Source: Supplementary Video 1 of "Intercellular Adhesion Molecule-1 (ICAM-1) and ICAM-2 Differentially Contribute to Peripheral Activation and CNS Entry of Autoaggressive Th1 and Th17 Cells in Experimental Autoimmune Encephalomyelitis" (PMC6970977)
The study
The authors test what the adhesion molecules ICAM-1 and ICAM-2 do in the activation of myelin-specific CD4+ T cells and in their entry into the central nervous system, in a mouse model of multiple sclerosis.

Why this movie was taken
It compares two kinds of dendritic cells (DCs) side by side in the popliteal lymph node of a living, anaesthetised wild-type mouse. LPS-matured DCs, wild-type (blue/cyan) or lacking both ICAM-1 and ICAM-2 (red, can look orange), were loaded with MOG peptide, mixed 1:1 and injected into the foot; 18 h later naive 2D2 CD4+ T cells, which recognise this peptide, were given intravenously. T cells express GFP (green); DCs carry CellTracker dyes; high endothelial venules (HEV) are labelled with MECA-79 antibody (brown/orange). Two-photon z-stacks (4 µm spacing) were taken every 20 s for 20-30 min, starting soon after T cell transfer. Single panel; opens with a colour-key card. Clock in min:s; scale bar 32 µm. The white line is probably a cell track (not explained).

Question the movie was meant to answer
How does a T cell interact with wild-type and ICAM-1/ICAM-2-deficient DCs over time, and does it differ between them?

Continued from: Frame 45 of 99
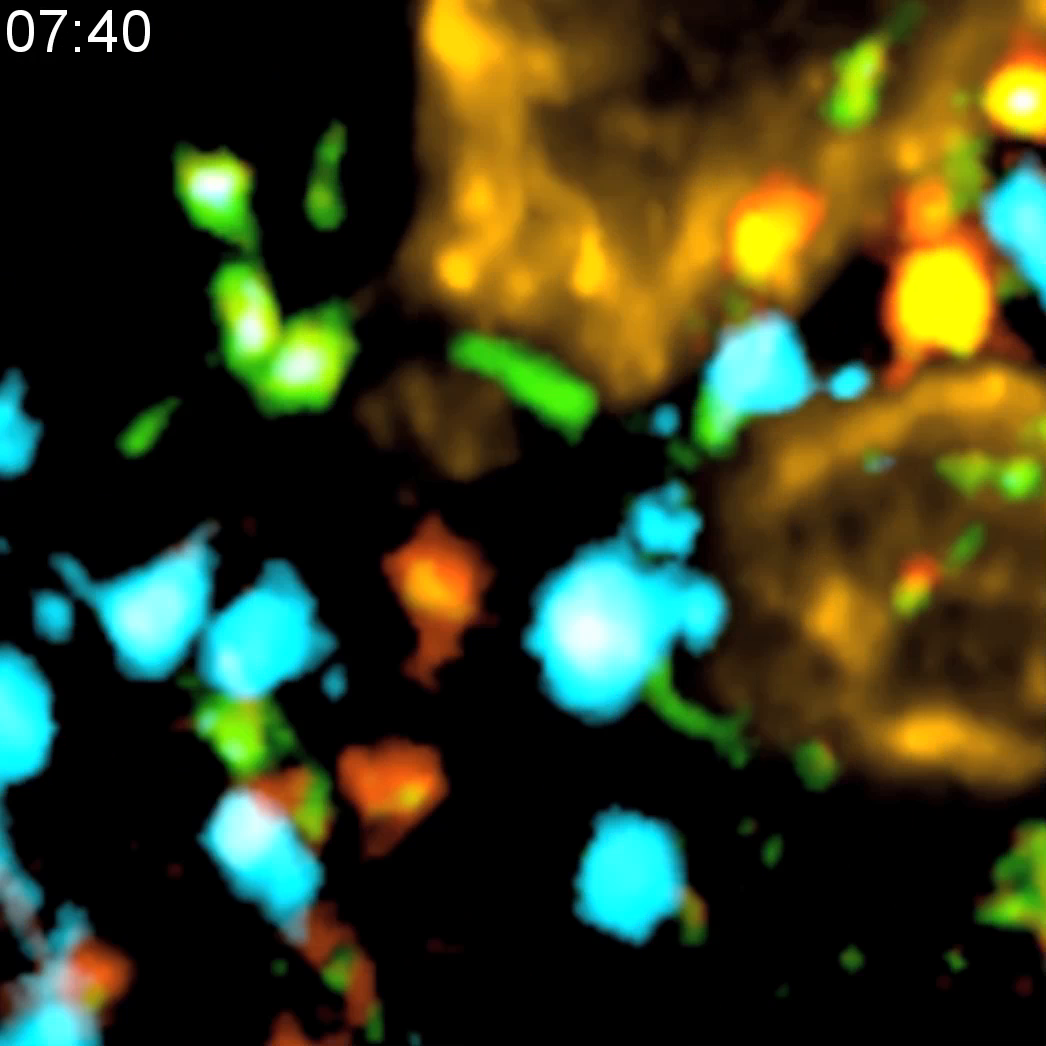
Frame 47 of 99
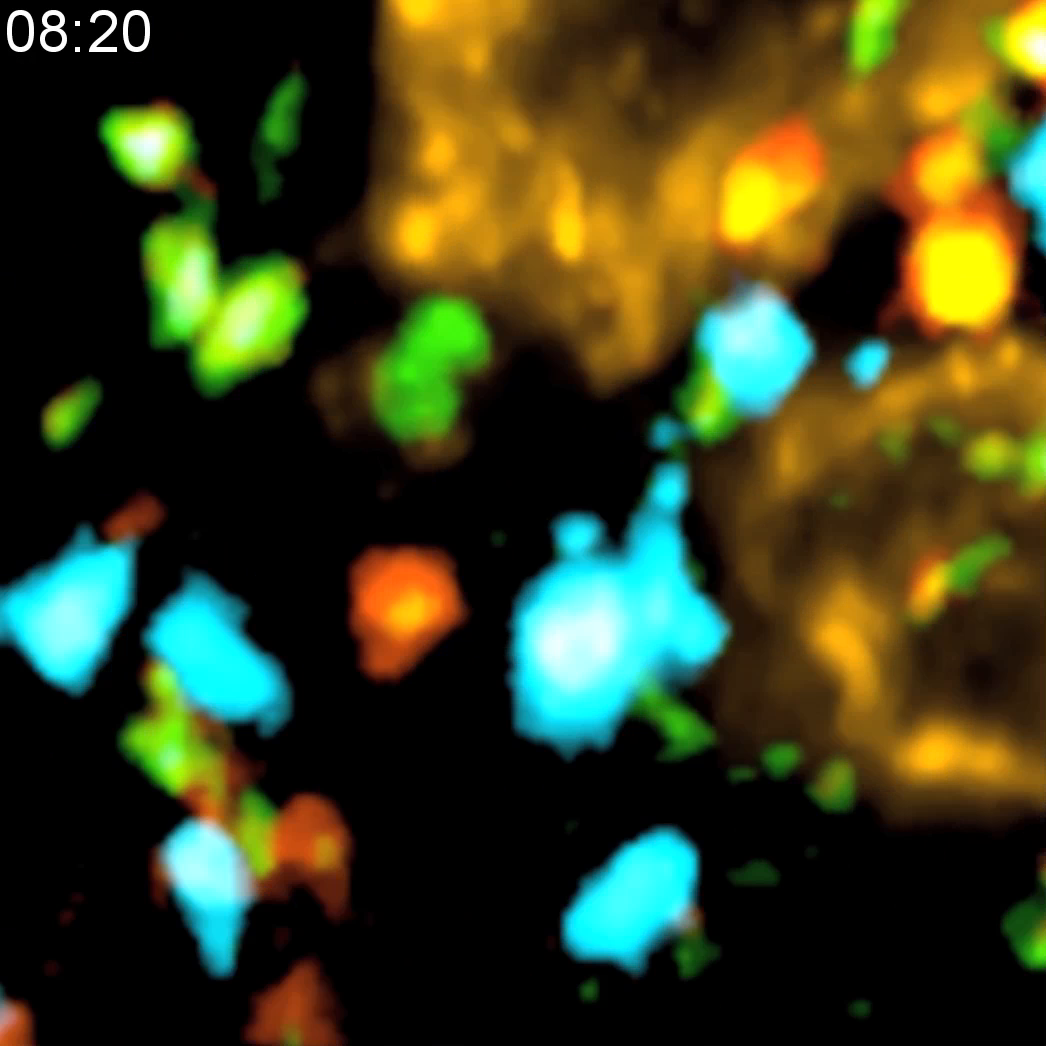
The T cell at the venule tip has turned and released its rear, so it is now crawling rather than merely stretching. At 08:00 its leading end sprouts a side lobe over the faint MECA-79 patch. By 08:20 the body has folded into that lobe, and the end that had held near the gap between the venules has followed. This fits a new actin-driven front, with myosin contraction probably drawing in the rear. It leaves the large wild-type DC further behind, and its new front points toward the nearest ICAM-deficient DC across a clear gap, so its turn may be exploration rather than attraction.

The large wild-type DC regrows its process within 20 seconds, tapering up into the gap between the venules. The nearest ICAM-deficient DC withdraws its tail and rounds up. Another has crept against a GFP-positive body beside a wild-type DC; if that is a T cell, it may touch both genotypes, though its mixed-signal surroundings leave this uncertain.

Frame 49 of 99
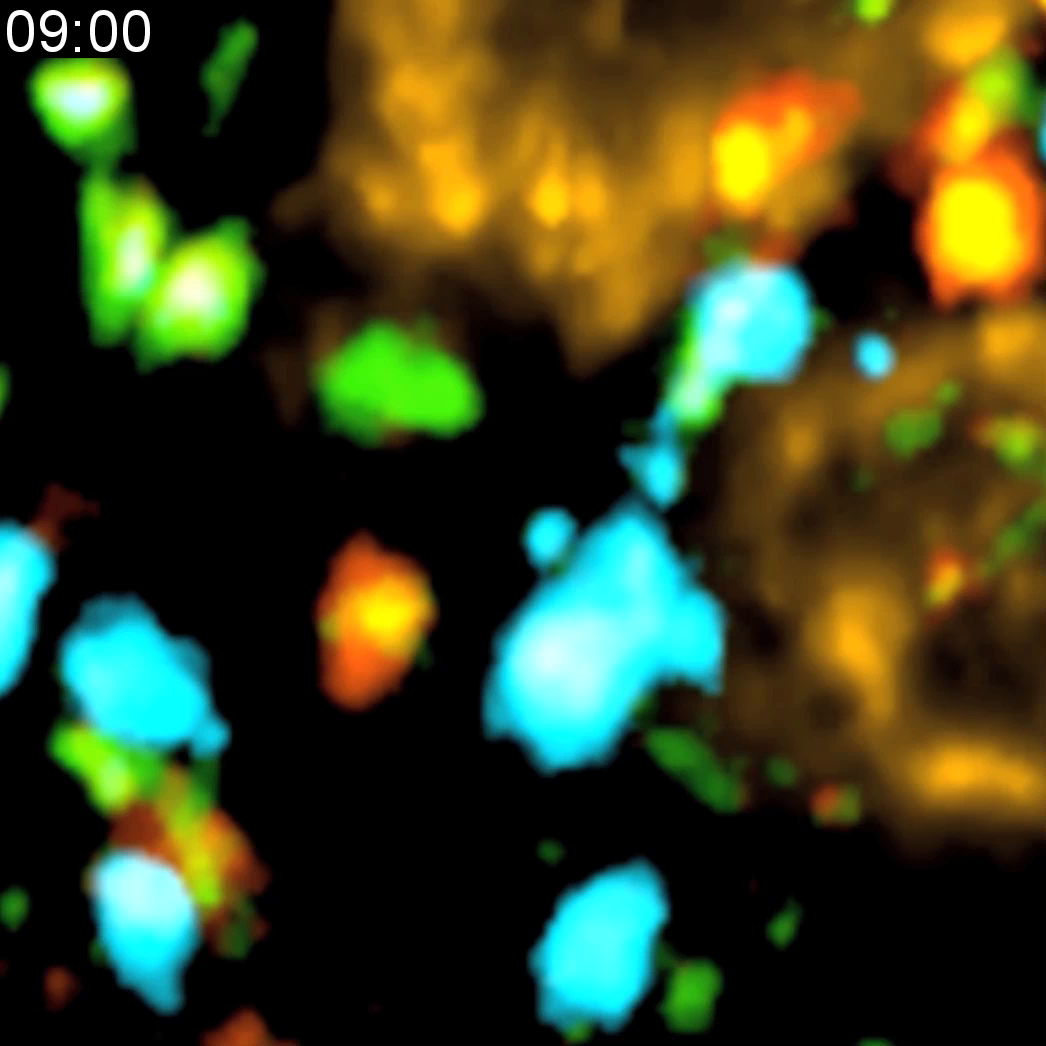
The T cell at the venule tip has let go of the brighter MECA-79-labelled wall without committing to a DC. After the two-lobed form of 08:20, whose image is repeated at 08:40 and so says nothing about how long that shape lasted, it has by 09:00 drawn in the lobe against the venule and lies crosswise as a smooth, stout rod over the faint MECA-79 patch. A turn of about a right angle with only about 4 µm of travel fits competing actin-driven fronts while part of the cell stays held. A gap to the nearest ICAM-deficient DC stays open, so no synapse is evident, although that DC has lengthened along the direction of the T cell.

In the gap between the venules, a GFP-positive body now lines the flank of a wild-type DC, and the large wild-type DC's process reaches it only as a separated or thinly connected tip. This could be a T cell touching wild-type DCs. The ICAM-deficient DC beside the other GFP-positive body shifts further against it, so possible contacts involve both genotypes and still show no preference.

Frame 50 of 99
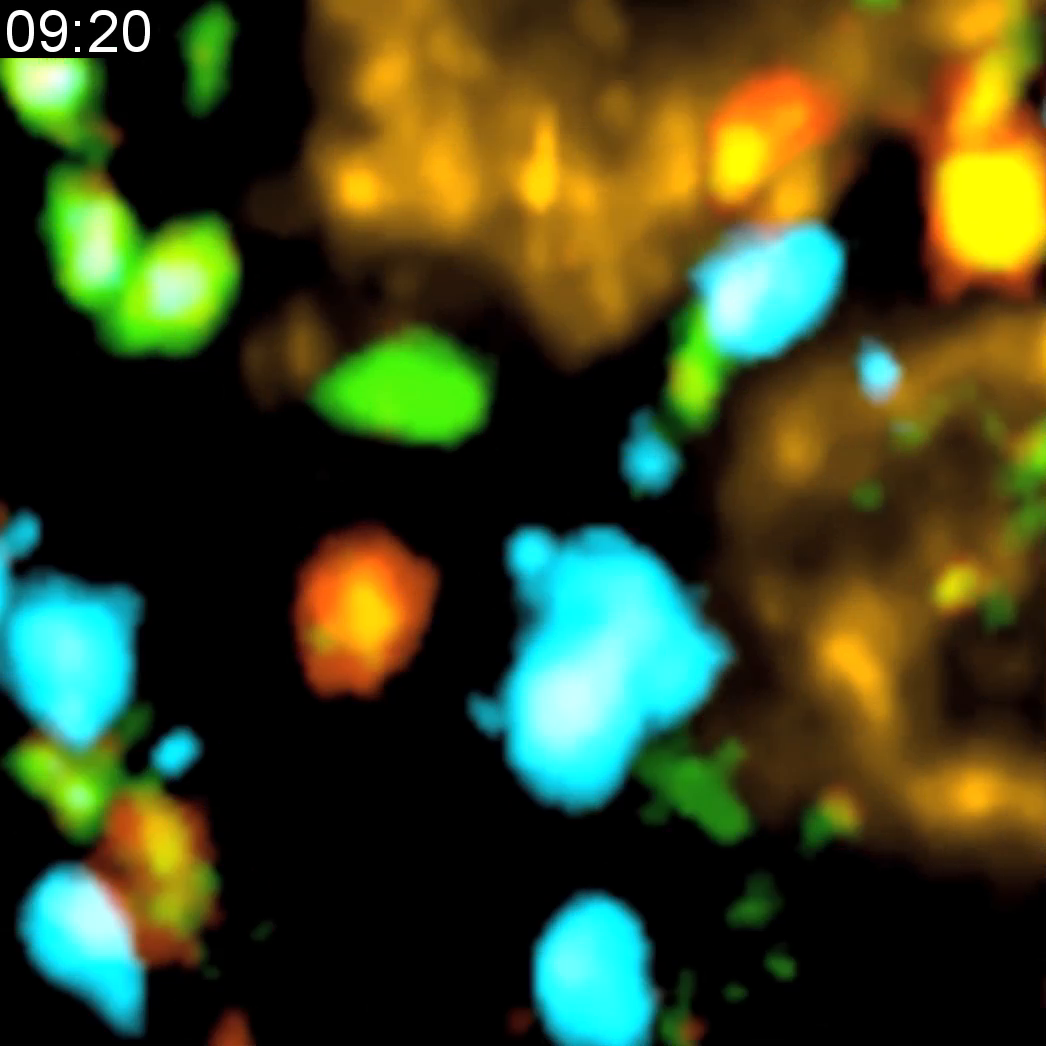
The T cell that had been held at the venule tip now reverses, sliding about 2–3 µm back beneath the tip, parallel to the vessel, rather than carrying on toward the nearest ICAM-deficient DC. Its body tapers to a point toward the faint MECA-79 patch, which it no longer covers, while its broad end faces the large wild-type DC's side of the tissue. This fits a motile cell with a wide actin-rich front and a trailing tail still peeling from its last attachment. The gap to the ICAM-deficient DC stays open, supporting my earlier guess that the turn was exploration.

The large wild-type DC draws its process back from the gap between the venules, stranding the tip beside the GFP-positive body, and a rounded lobe joins its upper edge. Near the other GFP-positive body, a wild-type DC tapers to meet it as a side piece comes away, and the ICAM-deficient DC compacts against it. If that body is a T cell, it may touch both genotypes at once.

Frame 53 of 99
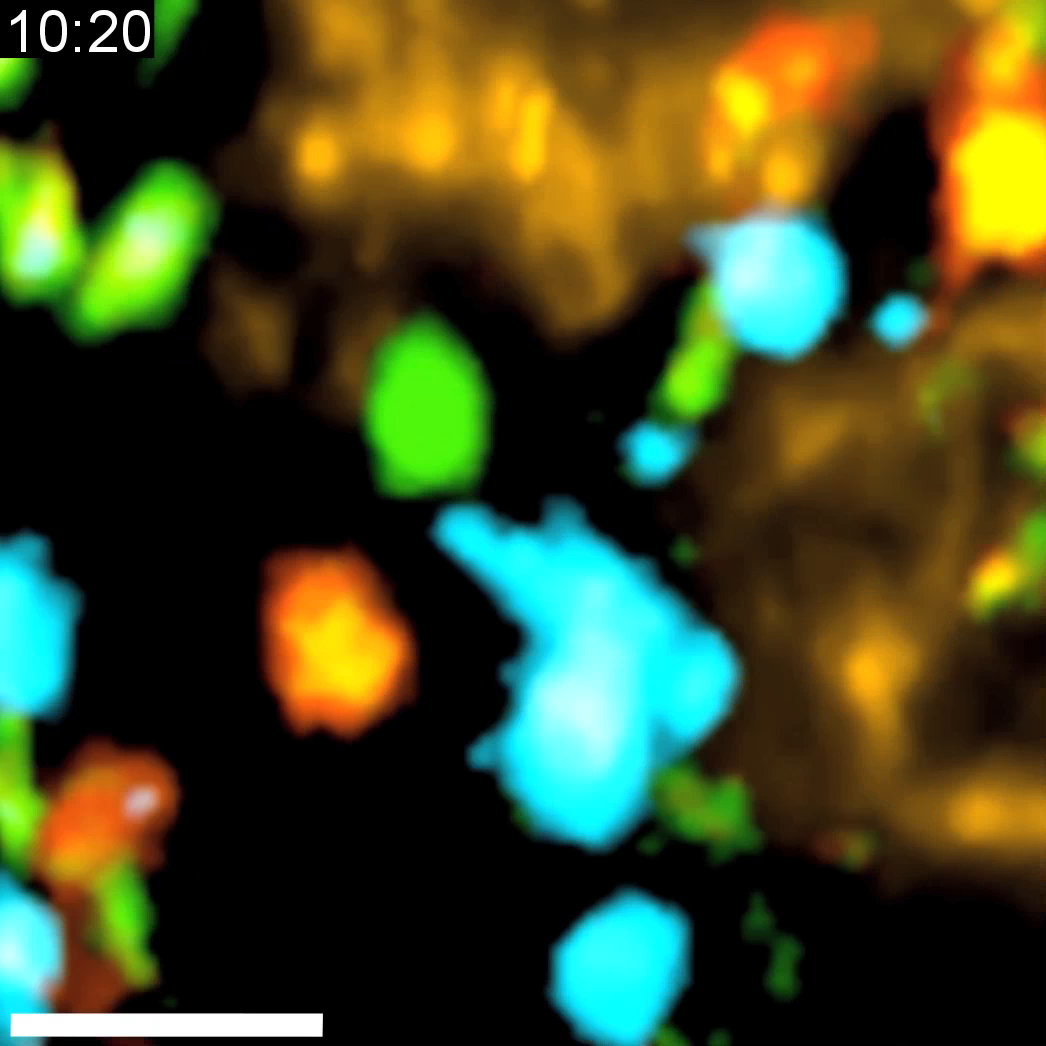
The T cell and the large wild-type DC are now closing on each other, nearly reaching first contact. After 09:20 the T cell draws in its tapered tail and pushes its blunt end down toward the tissue between the two DCs, so by 10:20 it is an upright oval clear of the venule tip. This fits myosin-driven tail retraction and a newly oriented actin front.

The DC adds the other half of the approach. Its rounded upper lobe spreads by 09:40, sharpens into a process by 10:00 and thickens into an arm by 10:20, its tip advancing roughly 7 µm in a minute and ending about 1 µm from the T cell. Dendrite probing may thus bring peptide–MHC to a passing T cell, although its aim could be chance. The ICAM-deficient DC only ruffles, several micrometres away.

At the other possible contact site, a second GFP-positive body becomes distinct against an ICAM-deficient DC, suggesting that this genotype can also hold neighbours, if these are T cells.

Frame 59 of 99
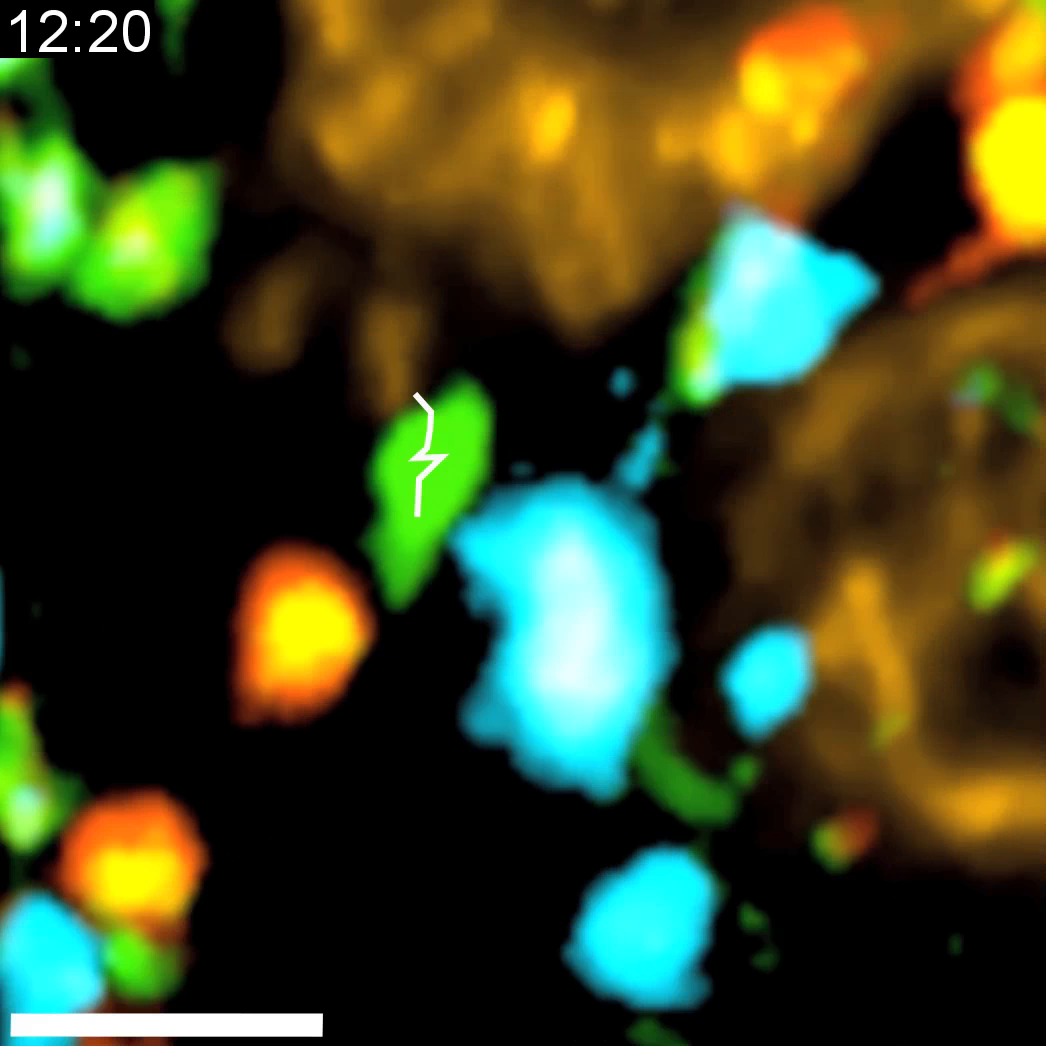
The T cell makes its first close contacts with DCs, first with the wild-type one and then with the ICAM-deficient one, and slips between them rather than stopping. By 10:40 the wild-type arm tip meets its lower side. By 11:00 its narrowed lower end sits between that tip and a faint upward process from the ICAM-deficient DC, apparently touching both. By 11:40 the T cell has pulled that end back, shifting about 1 µm and rounding up against the wild-type arm, while the ICAM-deficient DC has withdrawn its process. At 12:00 the T cell lies along the broadening arm and sends a new tip to the ICAM-deficient DC. By 12:20 this tip has passed into the space between the DCs, its flank still against the wild-type cell.

The 11:20 image repeats 11:00, so the apparent standstill there is not evidence of a stop; from 11:40 the cell advances slowly, by one to two micrometres per image. This resembles scanning, with actin building a new front while the flank samples peptide–MHC, more than a mature synapse. The wild-type contact is the earlier, broader and more continuous one, consistent with ICAM–LFA-1 adhesion, but the DC's larger, advancing arm could equally explain it.

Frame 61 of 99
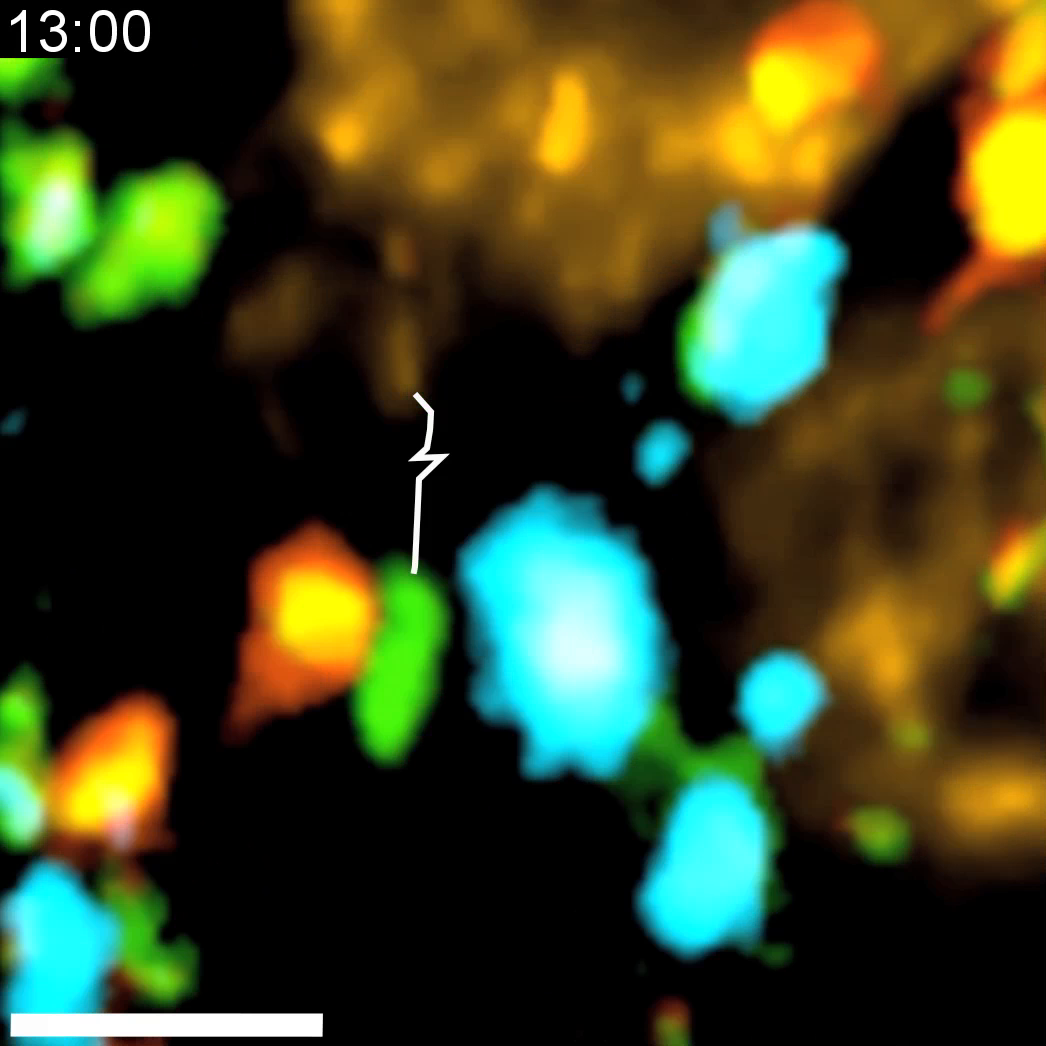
The T cell leaves the wild-type DC and slides along the ICAM-deficient one without slowing. By 12:40 it has squeezed between them as a broad front with a tapered tail, its sides against both, while the wild-type DC draws its arm into a rounder body. By 13:00 the tail is in, and the T cell is a smooth rod with one flank along the ICAM-deficient DC, separated from the wild-type DC by only about 1.5 µm.

It covers roughly 7 µm in each 20 s, about twice the usual mean for naive T cells in lymph nodes, so neither contact has yet triggered a visible stop. Actin flow at the front and tail contraction probably carry it through. A broad flank contact evidently does not need DC ICAMs, which weakens my earlier hint that the wild-type contact was favoured; the wild-type arm's withdrawal may also have ended that one.

Elsewhere, a smaller wild-type DC presses against a dim GFP-positive body that reaches the large one. If this is a T cell, it may touch both.

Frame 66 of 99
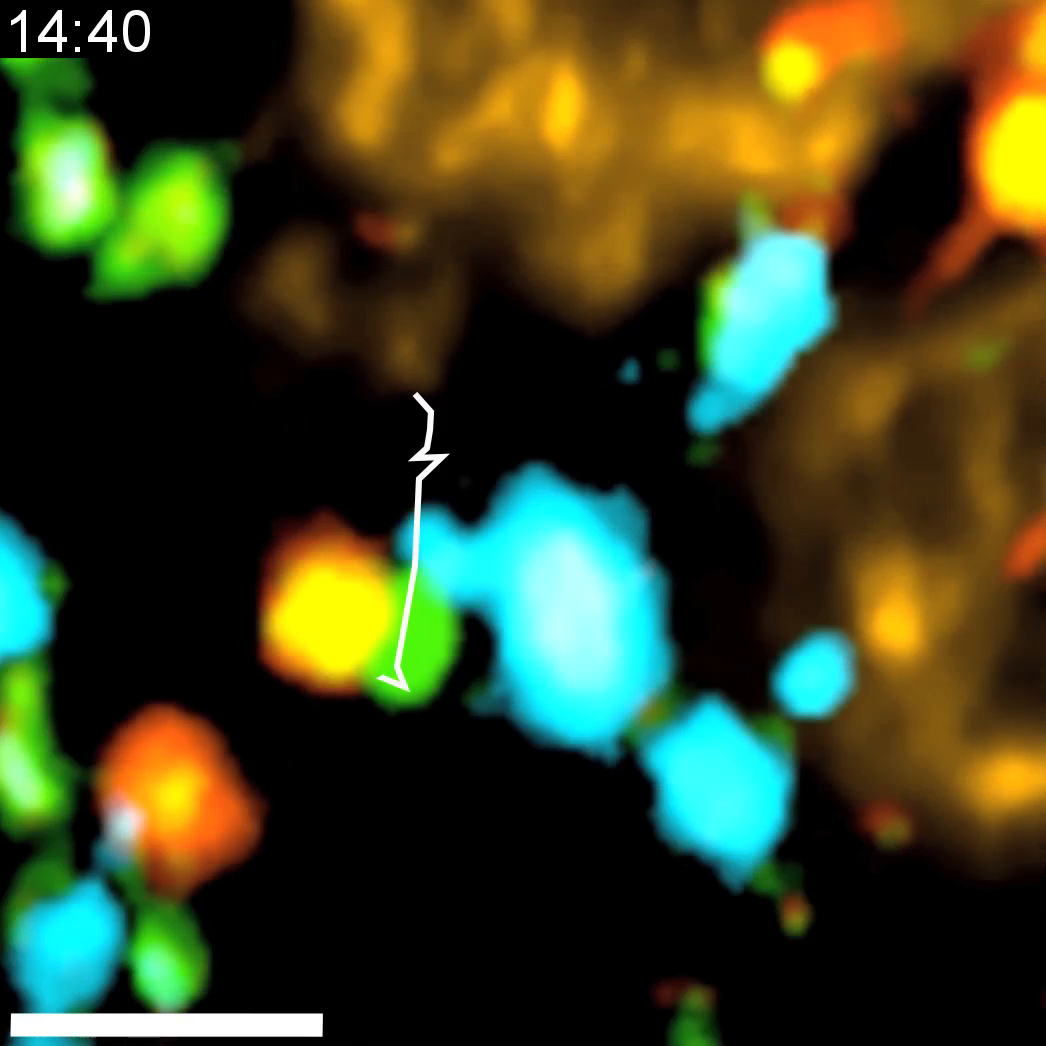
The T cell now stops beside the ICAM-deficient DC. At 13:20 it fans into a wedge, its narrow end on the deficient DC and one corner meeting a short protrusion of the wild-type DC, as if testing a new front. By 13:40 it has let go of that protrusion and swung back along the deficient DC's flank, with a gap of nearly 2 µm to the wild-type DC; the 14:00 image repeats this one. By 14:40 it has shortened and rounded, only about 2 µm from its 13:00 position.

This confinement and rounding fit peptide recognition, where calcium probably slows motility, though crowding could also trap it. The slowing begins with the deficient DC as the broad contact and the wild-type DC touching at most one corner, so DC ICAM-1/-2 are probably unnecessary for it, although a thin wild-type process could go unseen. In a similar experiment with ovalbumin peptide, ICAM-deficient DCs arrested naive CD4+ T cells as efficiently as wild-type ones (PMC6682365). Peptide–MHC or CD48–CD2 might suffice.

The wild-type DC sends an arm to the T cell's upper end by 14:20, and it overlaps that end by 14:40. The T cell now touches both genotypes, so later persistence cannot be credited to either alone.

